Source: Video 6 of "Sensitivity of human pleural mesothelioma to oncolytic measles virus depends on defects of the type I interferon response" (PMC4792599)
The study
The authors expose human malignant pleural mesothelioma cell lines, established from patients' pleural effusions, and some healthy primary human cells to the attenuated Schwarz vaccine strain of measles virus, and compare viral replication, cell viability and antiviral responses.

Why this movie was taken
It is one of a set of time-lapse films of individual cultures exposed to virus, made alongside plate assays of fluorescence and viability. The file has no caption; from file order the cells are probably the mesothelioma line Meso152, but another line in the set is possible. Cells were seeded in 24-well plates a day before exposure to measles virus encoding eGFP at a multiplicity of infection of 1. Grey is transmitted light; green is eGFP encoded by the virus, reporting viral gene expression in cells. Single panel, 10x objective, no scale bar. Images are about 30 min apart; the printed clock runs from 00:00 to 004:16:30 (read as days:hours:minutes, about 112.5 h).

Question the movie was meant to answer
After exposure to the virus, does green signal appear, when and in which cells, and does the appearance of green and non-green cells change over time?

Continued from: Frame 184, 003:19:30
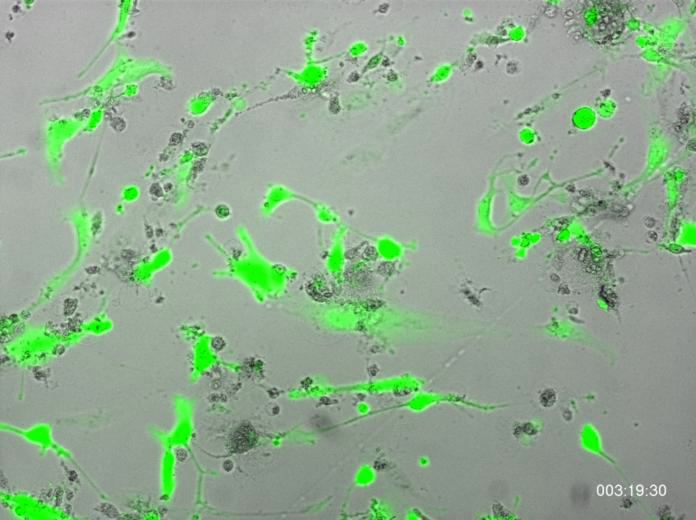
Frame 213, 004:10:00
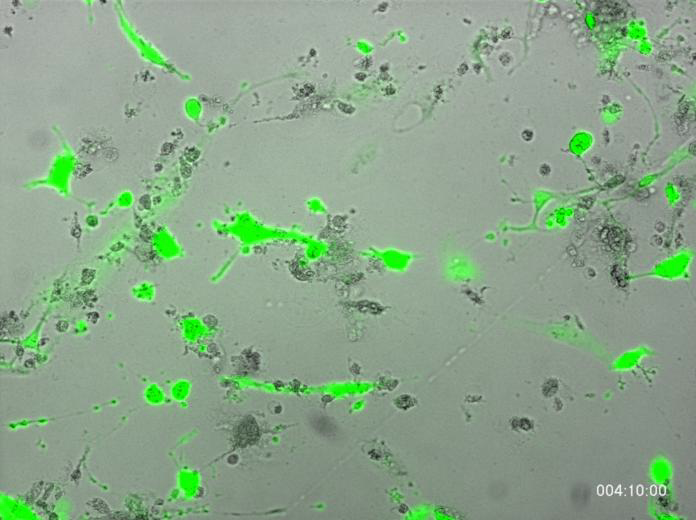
The infected cells thin out further by collapse and rupture, and the central sheet runs the whole sequence. It stays broad and dim to 95:30, contracts into a bright body by 96:00 to 96:30, swells into eGFP-filled blebs at 99:30, fades from 100:00 to 101:30 and is mostly dark granules by 102:30. Its brightening on contraction confirms that its dimness was thinning, and eGFP was lost only later, probably through a leaking membrane. The bright upper-centre cell balloons at 100:00 and is dark by 100:30, and a rounded cell at the end of the lower strand by 102:30. The faint fluorescence over bare substrate also rises, as released eGFP would produce, though an imaging offset could contribute.

The smooth sphere at the upper right, which I expected to rupture next, still holds its eGFP, so swelling does not predict imminent lysis.

At the lower left, the two cells that shared an outline are apart by 93:00. Two neighbours there later meet, round up as one mass by 101:00, then part as two compact bodies by 102:30 beside a beaded process. They probably only adhered, although one cell fragmenting is possible, and neither has respread.

The many-armed cell keeps remodelling its arms and apparently links with the cell to its right, but they are apart by 106:00, again suggesting contact rather than fusion.

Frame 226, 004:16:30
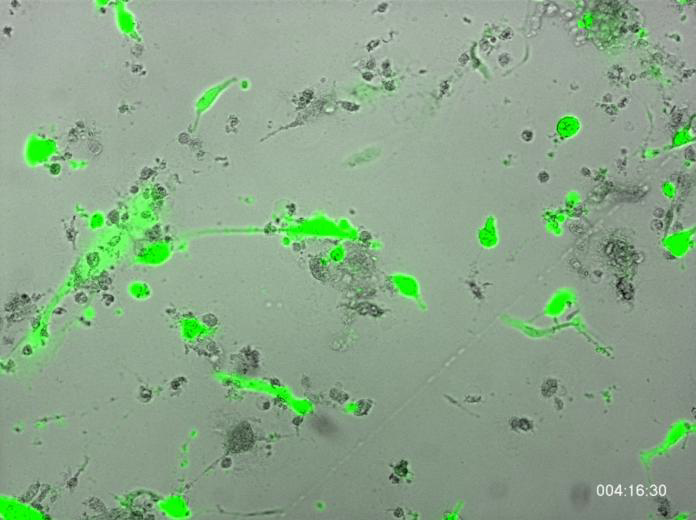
The infected cells end the film mostly lost, but the survivors still contract, spread and crawl. The two compact lower-left bodies lose their eGFP one after the other, the first by 110:00 and the second by 111:00, leaving dark granules. That supports dying over productive division, and shows their membranes were already separate.

Right of centre, a faint, flat cell shrinks to a bright, compact body between 110:30 and 111:30, again concentrating thinly spread eGFP. Conversely, the rounded cell in the upper left respreads into a spindle, and the many-armed cell moves rightward, trailing a long tail. The upper-right sphere still holds its eGFP.

The broad, faint sheet on the left brightens, most clearly by 112:30, beside a flattening positive cell. Fusion could have let eGFP flow in, but contraction or late viral expression could also explain it.

Overall, viral expression appeared from about 12.5 h, became widespread and preceded many deaths. Without an uninfected culture, the film cannot assign every death to the virus.

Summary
Measles virus turns these human cells, probably Meso152, into producers of viral proteins, and many positive cells eventually contract and rupture. Until about 12.5 h the layer stays nearly continuous, divides and shows no eGFP. Scattered cells then express viral genes, consistent with independent primary infections; one divides at 16:30 and both its daughters die. By 30 h positive patches stand among many negative cells. eGFP-positive area grows from about 5 per cent of the field at 30 h to 28 per cent at 57.5 h, peaks near 44 per cent at 67 h and falls to about 13 per cent as cells contract and die.

Many positive cells follow one sequence: they contract, which concentrates eGFP, then bleb or stay compact, then become dark granules, several after ballooning into eGFP-filled blebs. This fits apoptosis followed by membrane failure, though no death marker was used. Other positive cells keep spreading and crawling. By 79 h bare substrate separates the cells; by 112.5 h few intact cells remain among debris. Sudden sharing of eGFP with a faint or negative neighbour, at 28:30, 36:00 and 89:30, indicates probable small fusions, but many contacts separate and extensive syncytia were not evident.

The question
Viral eGFP appears from 12:30 to 13:00, first in a few flat, spread cells. It is absent at 00:00, patchy at 30 h (001:06:00), widespread at 57.5 h (002:09:30) and present in most remaining spread cells at 79 h (003:07:00). Positive cells contract, fragment, probably fuse, or persist as motile cells. Negative cells initially divide, and at least one barely positive cell later fragments. By 112.5 h (004:16:30) few intact negative cells remain, but some may have become positive, left the field or died.

The movie answers onset and appearance clearly, but the fate of negative cells only partly. Without an uninfected culture, it cannot attribute every death to virus.

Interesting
1. Collapsed cells keep eGFP for very different times, about 4 h in one and 10 h in another. Execution of death and membrane failure may be separately controlled. I am confident of the delay, less of its mechanism. Caspase reporters, a membrane-impermeant dye and caspase or necroptosis inhibitors would test it.

2. Fusion looks real but limited: eGFP jumps into a neighbour within 30 min while the total is nearly kept, yet other touching cells part, and one outlives its neighbour's rupture. Cell-to-cell fusion by vaccine strains depends on CD46 density (PMC5609906), so low CD46 or H/F, or contractile separation, could limit syncytia. I am fairly confident of the transfers, less that each is fusion. Mixing cells with two cytoplasmic dyes, labelling nuclei and staining H, F and CD46 would test this.

3. Mitosis goes on during infection but can go wrong: an eGFP-positive cell divides and both daughters die, and a weakly positive or overlapped cell divides into three at 56:00. Virus-induced stress, fusion-made polyploidy or the tumour cells' own extra centrosomes could contribute. The events are clear, their link to the virus a guess. Labelled chromosomes and centrosomes, with uninfected controls, would separate these causes.

